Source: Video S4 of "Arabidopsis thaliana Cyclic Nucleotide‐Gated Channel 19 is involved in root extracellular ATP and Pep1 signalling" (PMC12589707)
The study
The authors image cytosolic free calcium in roots of wild-type (Col-0) and cngc19-1 plants, a T-DNA insertion loss-of-function mutant of Cyclic Nucleotide-Gated Channel 19, and ask whether this channel takes part in root responses to damage signals such as extracellular ATP. They also measure gene expression in roots.

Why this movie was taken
It belongs to the control set for the 0.3 mM ATP treatments. It shows one representative cngc19-1 root expressing cytosolic GCaMP3 under the 35S promoter (green; an intensity-based calcium sensor, brighter when cytosolic calcium rises). At 50 s, 1 µL of 0.6 mM NaCl control solution, without ATP, was added directly to the root tip. Images were taken every 5 s for 300 s (61 frames). Single panel, root tip pointing down; no clock or scale bar is visible in the first and last frames. The paper's full root tip measurements cover about 2.5 mm.

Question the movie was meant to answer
What does the GCaMP3 signal do along the mutant root tip before and after the control solution is added, and where?

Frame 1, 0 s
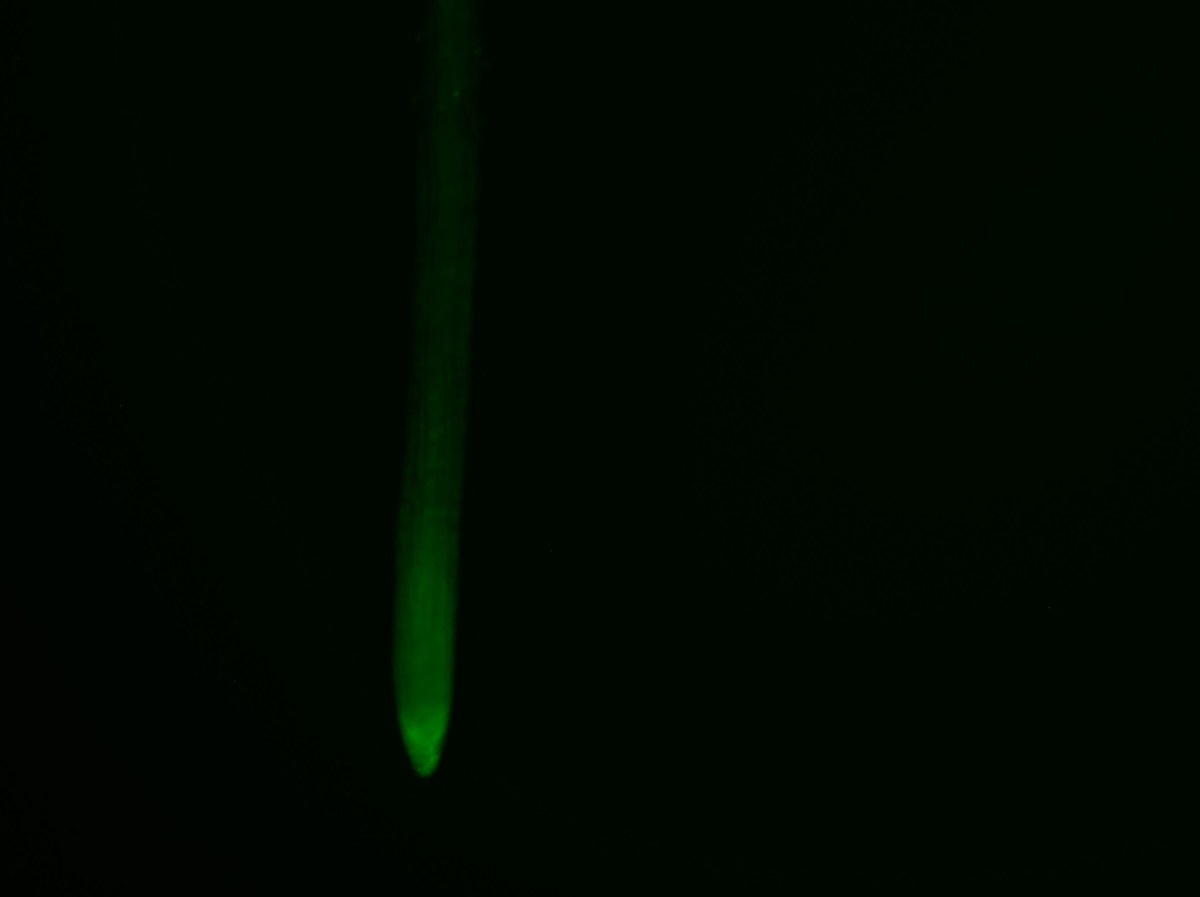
This is a living Arabidopsis root tip at rest, with the cap over the apex, the meristem behind it, and then cells that elongate and mature up the root. Plant cells keep cytosolic calcium low by pumping it into the wall, vacuole and ER, so opening channels produces a rapid rise. In other work, extracellular ATP leaking from damaged cells is sensed by the receptor kinase P2K1/DORN1, which triggers such a rise. CNGC19, a candidate calcium entry channel, is disrupted in this mutant. The drop due at 50 s carries no ATP; its 0.6 mM NaCl probably matches the sodium supplied with 0.3 mM disodium ATP. It therefore tests whether wetting, touch or salt alone can raise calcium.

Before treatment, GCaMP3 is brightest in the cap and extreme apex, moderate through the meristem and weak in older tissue. The close-up spans the shoulder of this gradient, where inner cell files outshine the outer ones. Because GCaMP3 is intensity-based, this pattern need not mean higher calcium at the apex: small, cytoplasm-rich cells hold more sensor per volume than vacuolated ones, and 35S expression and tissue thickness also vary. No local flare stands out along the root, but one frame cannot show whether calcium is steady; each region's later change must be judged against its own baseline.

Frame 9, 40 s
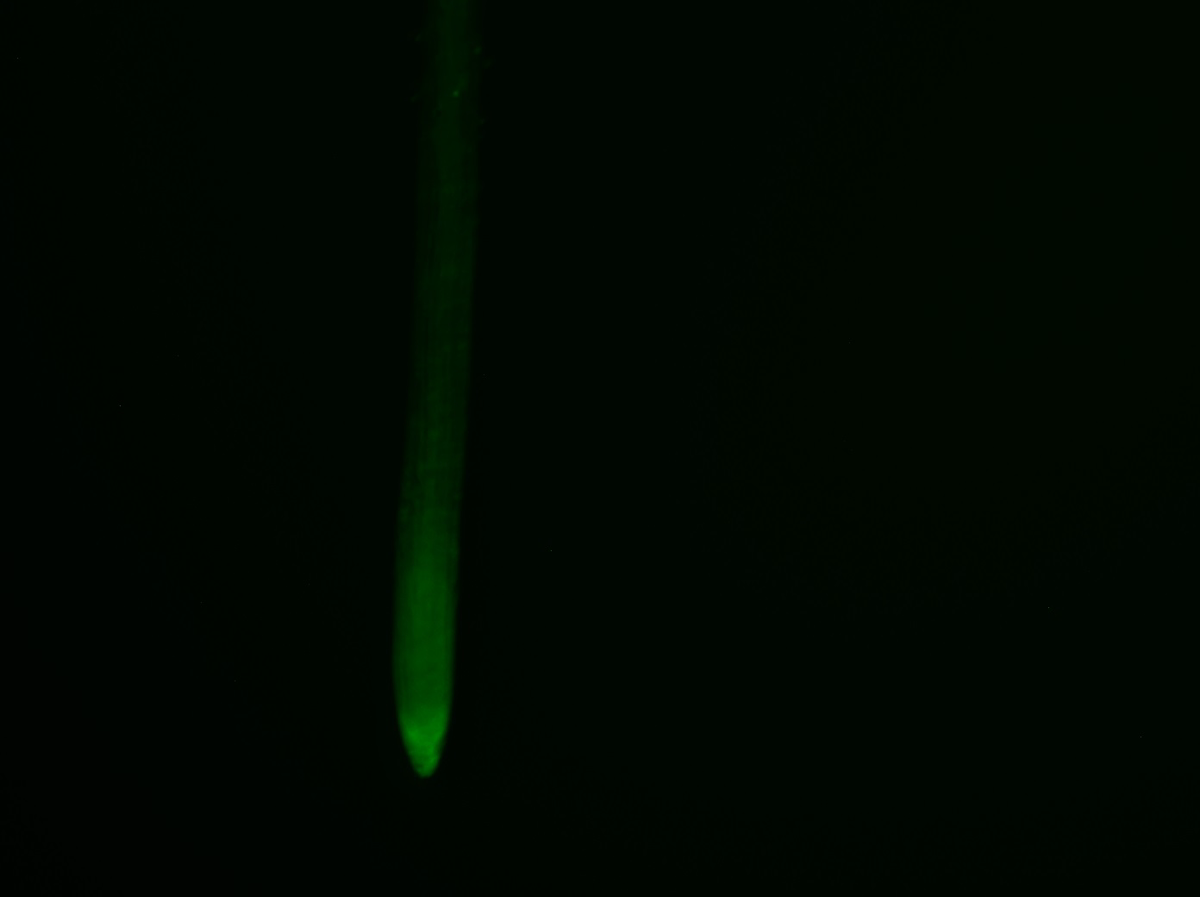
The untreated mutant root holds its cytosolic calcium steady: over these 40 s GCaMP3 neither rises nor falls beyond frame-to-frame flicker in the cap, the meristem or the older tissue, and no wave travels along the root. At this resolution, influx and the pumps that remove calcium therefore appear balanced, and losing CNGC19 does not make this resting root visibly unstable. Brief or single-cell transients could still be missed by sampling every 5 s and by blending the light of many cells.

The bright cap region, including the stronger patch on one flank, keeps its shape throughout. That persistence fits the earlier view that much of the gradient reflects sensor amount and tissue thickness, though a lasting calcium difference remains possible. The sensor also shows no obvious bleaching, so this is a usable baseline. The drop is still to come, so nothing here tests the response to wetting, touch or salt.

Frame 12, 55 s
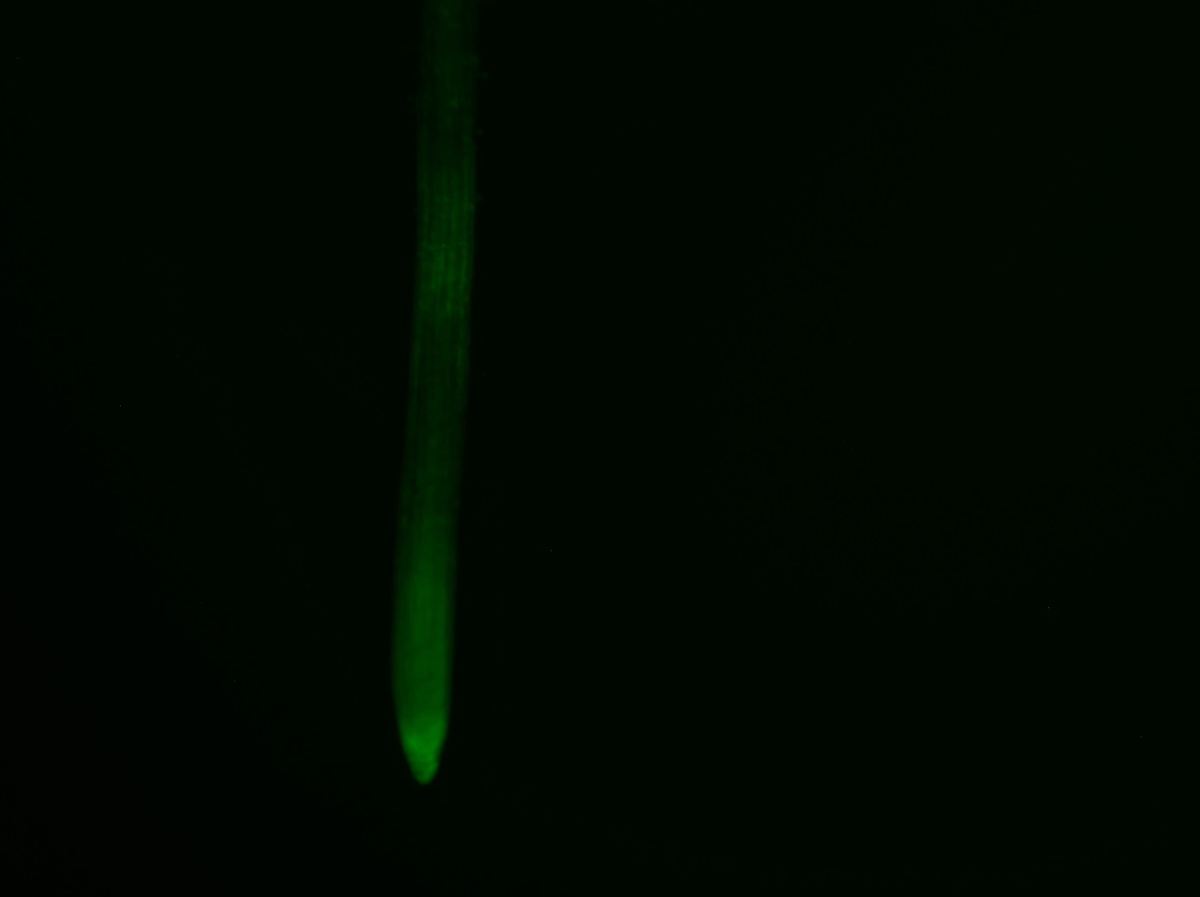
The mutant root answers the ATP-free drop with a fast, local calcium rise, so the added liquid alone can trigger entry or release without functional CNGC19. GCaMP3 stays at baseline through 50 s, then at 55 s roughly doubles in a band far behind the meristem, just tipward of the first young root hairs, so probably in late elongating or early maturing tissue. Several long cell files light up together, with weaker signal along the flanks toward the tip. Cap and meristem show no rise; both dim by just under a tenth, more likely an optical effect of the liquid than a calcium fall.

The root also shifts slightly tipward as the liquid arrives, so bending or flow may have stretched membranes and opened mechanosensitive channels. In other work, control drops raise calcium in Arabidopsis roots by a touch or hypo-osmotic response (PMC7503278), and this dilute solution could act either way. Salt itself seems less likely, because the drop was aimed at the tip, yet the tip did not respond. One frame cannot show where the rise began or whether it spreads.

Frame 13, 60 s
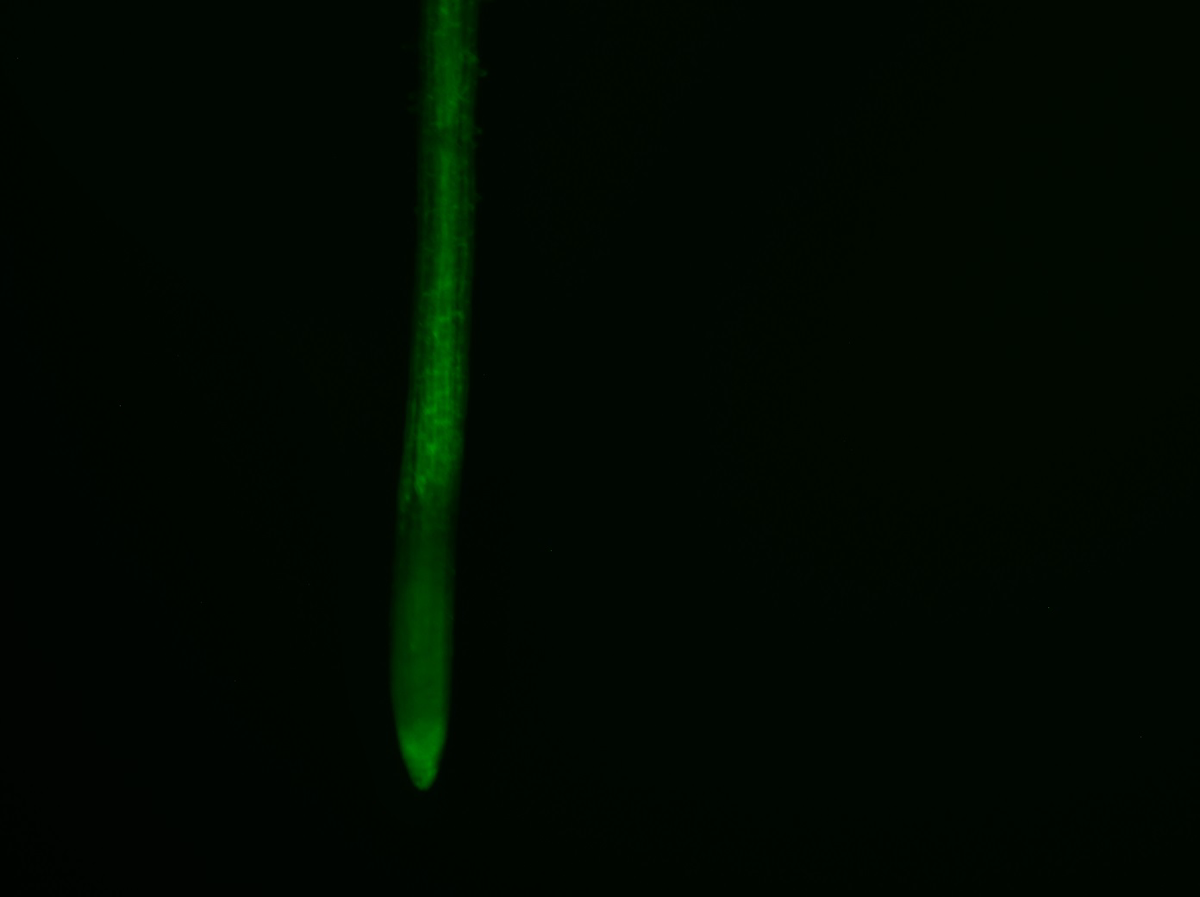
The mutant root has turned its local calcium rise into a regional one: within 5 s GCaMP3 brightens from the first band up through the older tissue and down to a sharp edge near the start of elongation. Small bumps on the older flanks, probably young root hairs, light up too, so epidermis takes part. In the brightest files patches alternate with dim gaps, as expected where thin cytoplasm surrounds large vacuoles.

A rise this large beside a nearly unchanged meristem and cap makes a focus shift an unlikely main cause. The tipward edge advanced about three root widths, probably several hundred micrometres. That could be a cell-to-cell wave, known in other root responses, or cells responding separately as liquid and bending reach them; 5 s sampling cannot separate these. The edge lies near a slight bend, so either strain or cell maturity could set it. Either way, this much calcium can rise without functional CNGC19 or added ATP.

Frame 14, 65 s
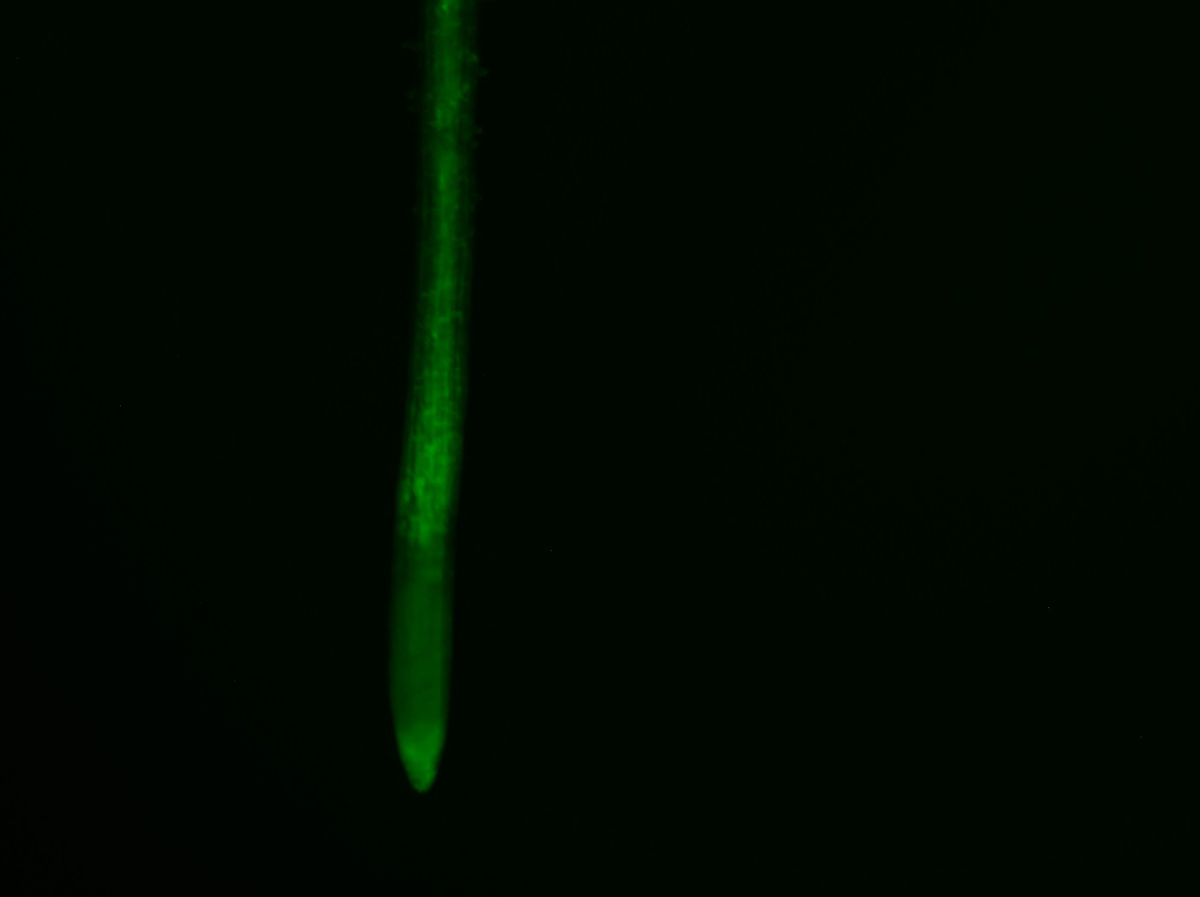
The mutant root's calcium rise is still moving tipward, recruiting younger cells that were near baseline 5 s ago, while the oldest responders have already passed their peak. Files just below the previous edge brighten strongly, so this is new activation and not the small root shift carrying bright tissue along. In the older tissue GCaMP3 has lost roughly a fifth of its rise, so removal there overtakes entry or release within about 5 s of the peak. The ragged edge, with some files ahead of their neighbours, now probably lies in early elongating tissue close to the meristem; meristem and cap show no rise.

The edge advanced about two thirds of a root width, against nearly three in the previous interval, so recruitment is slowing sharply. It has also passed the bend, which weakens my earlier idea that local strain there fixed its limit. An orderly advance fits relay between cells, perhaps by calcium-triggered release or a wall-borne signal, but younger cells may simply respond later to the same stimulus. Either route works here without functional CNGC19 or added ATP.

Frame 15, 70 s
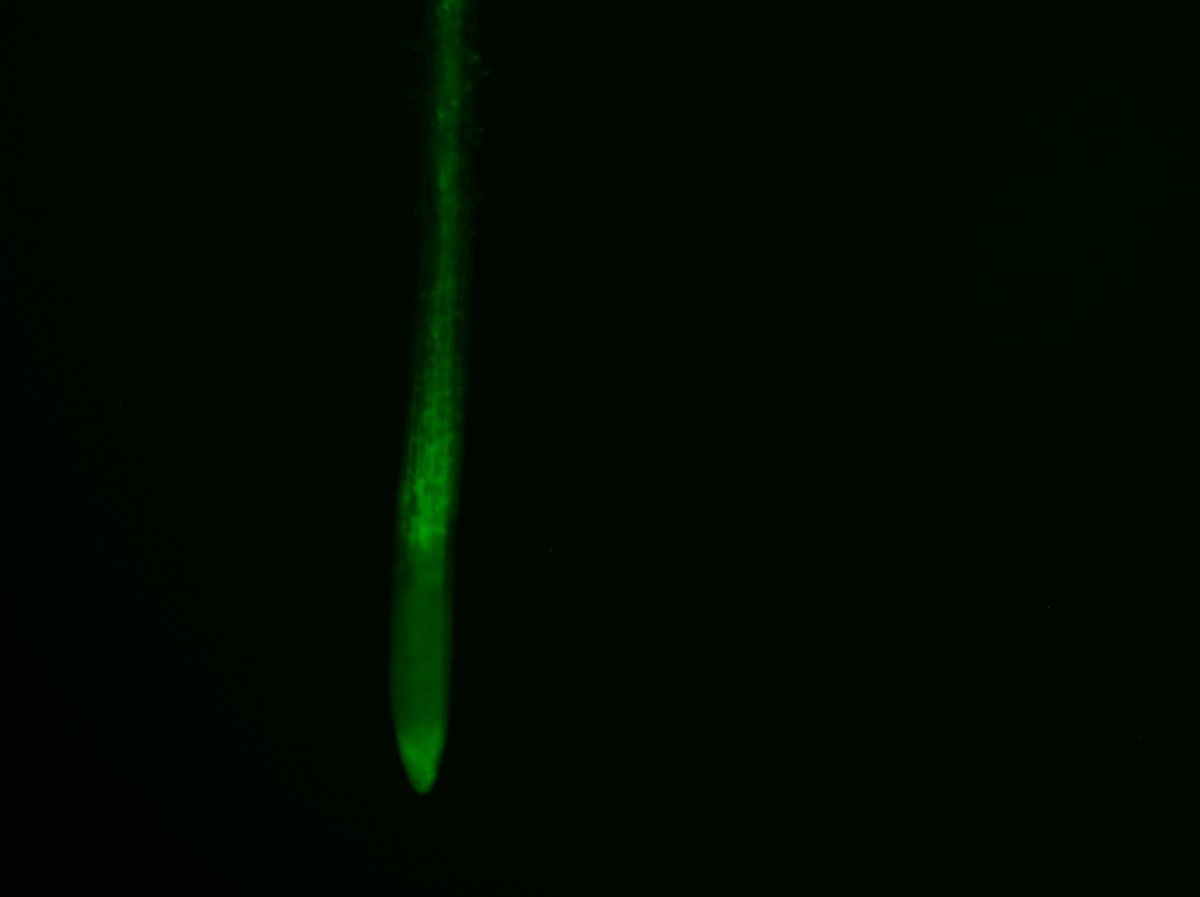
The calcium rise keeps working its way tipward, but more slowly, while the older tissue is clearing fast. The leading edge gains about a fifth of a root width, against two thirds in the previous 5 s, and the root itself hardly moves. GCaMP3 also brightens further in the cells just behind the edge, and its lateral flank fills in, so influx or release there still outpaces removal. The faint brightening just below the edge probably includes weak early rises as well as blurred light from bright neighbours; the cap shows no rise.

In the older tissue the signal loses about half of its remaining rise within this single interval, and the flanks fade first. Channels there have probably closed or desensitised, so pumps and vacuolar exchangers dominate only 10 s after the peak.

Slowing near the meristem suggests a developmental gradient: small, dividing cells may have fewer of the relevant channels or less vacuolar store, or feel less strain. A fading relay or stimulus would slow in the same way.

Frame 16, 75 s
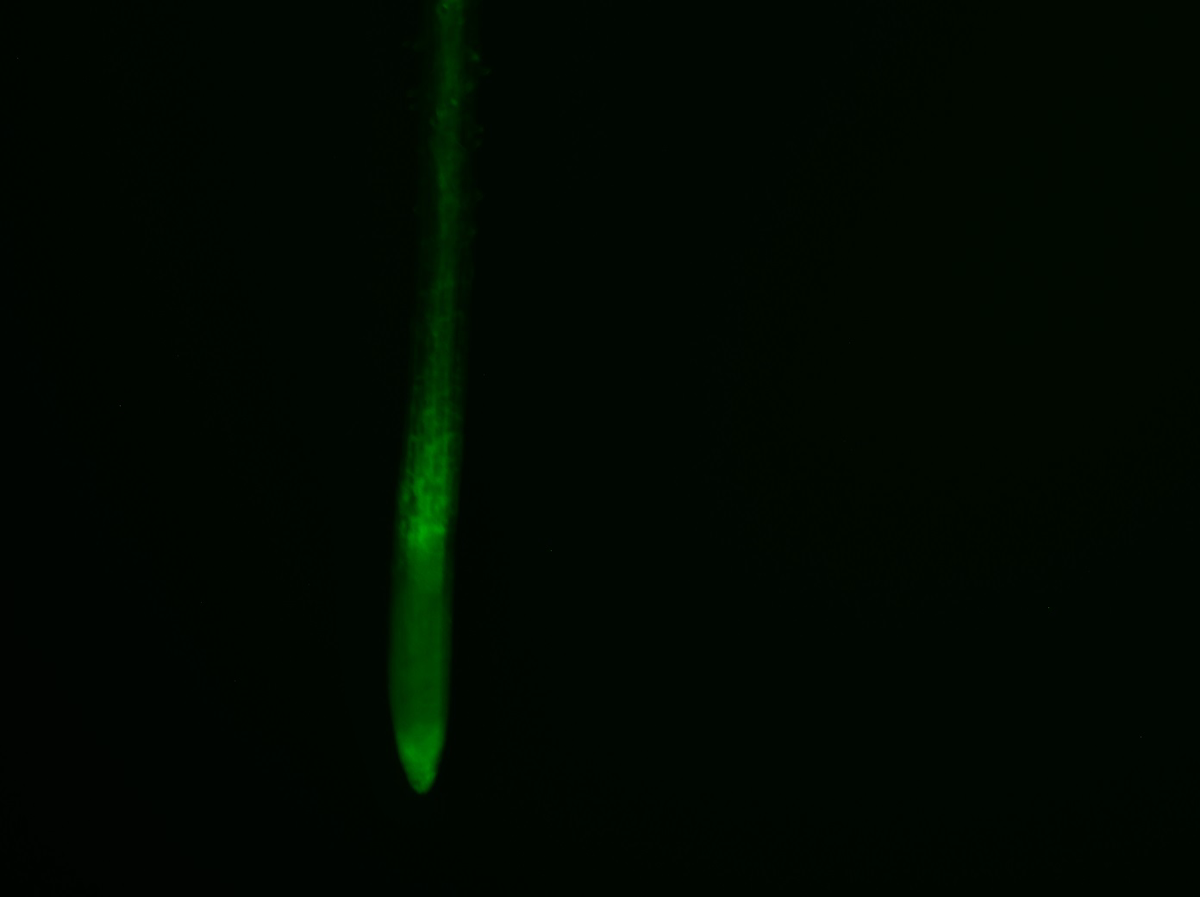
The mutant root has cleared most of its calcium rise from the older tissue and is now clearing the upper part of the responding zone, while its youngest responders are still gaining. GCaMP3 just behind the root hair region is within about a fifth of its starting level, and the flanks there have faded more than the central files. The cap does not fade, so dimmer illumination is unlikely, although liquid settling around the root may exaggerate the narrow look of the older part.

These cells rose and largely recovered within about 20 s, so their channels probably closed or desensitised quickly, letting calcium pumps and vacuolar exchangers outpace entry. Cells near the edge lag because they were activated later, though a larger rise or slower removal could add to this. Recovery proceeds without functional CNGC19, although its speed cannot be compared with wild type here.

The edge still advances, by roughly an eighth of a root width, and cells on both sides of it brighten. Recruitment is therefore slowing smoothly near the meristem and has not met a fixed limit.

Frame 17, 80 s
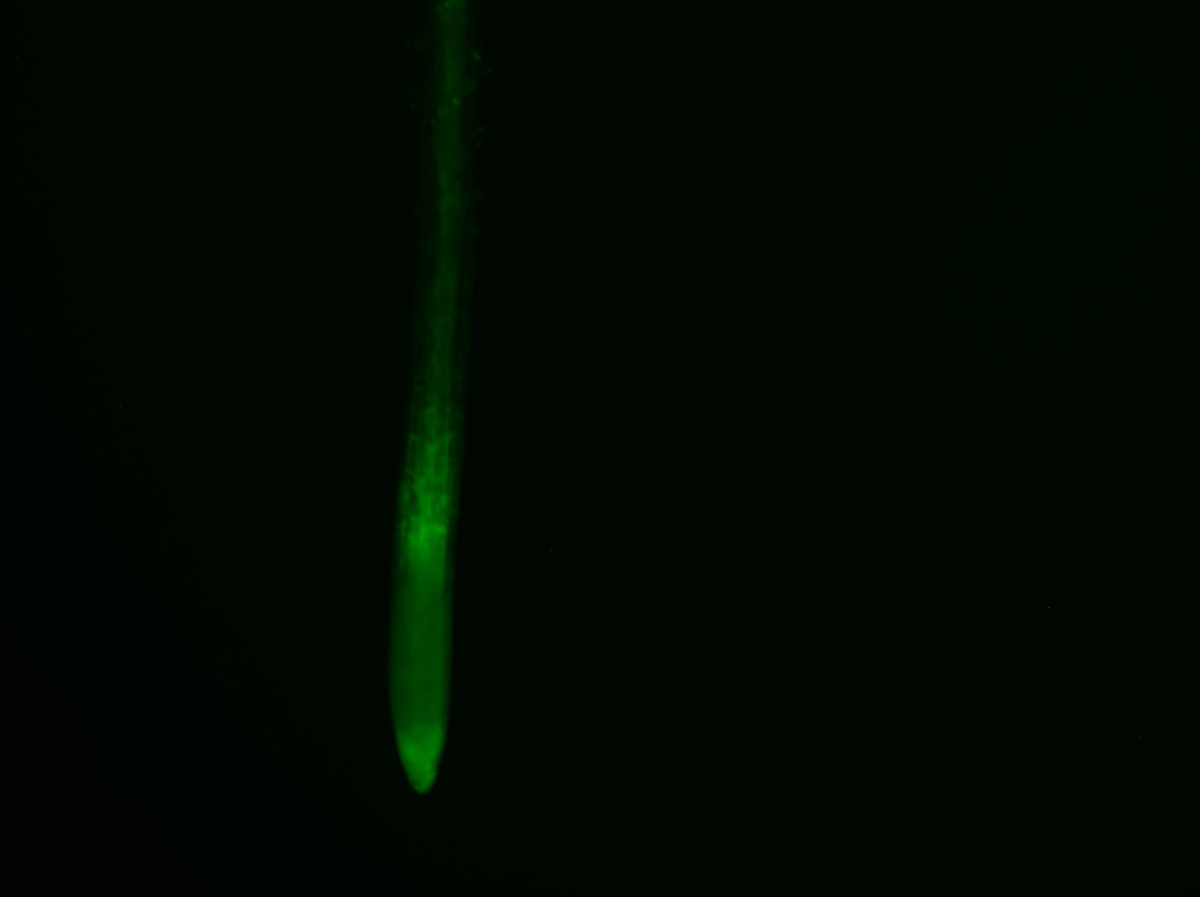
The mutant root keeps clearing calcium in the same tipward order as the rise, while the leading edge still creeps on. GCaMP3 falls to its lowest point since the drop through most of the older tissue, where outer files are now even dimmer than before the drop, partly perhaps because liquid changed how light reaches them. The loss is now strongest in the upper elongation zone, where central and flanking files fade together but keep their pattern of bright patches and dark gaps. Cells just behind the edge remain the brightest responders and still gain slightly.

This sequence supports the idea that each cell runs a similar transient from its own start time: entry or release shuts down, then pumps and vacuolar exchangers take over. The late cells may also have slower removal, since they hold more cytoplasm and less vacuole.

The edge gains about a tenth of a root width, continuing its smooth slowing. Meristem and cap brighten together by a few percent, reversing their dimming when the liquid arrived, so this is more likely optical recovery than a calcium response.

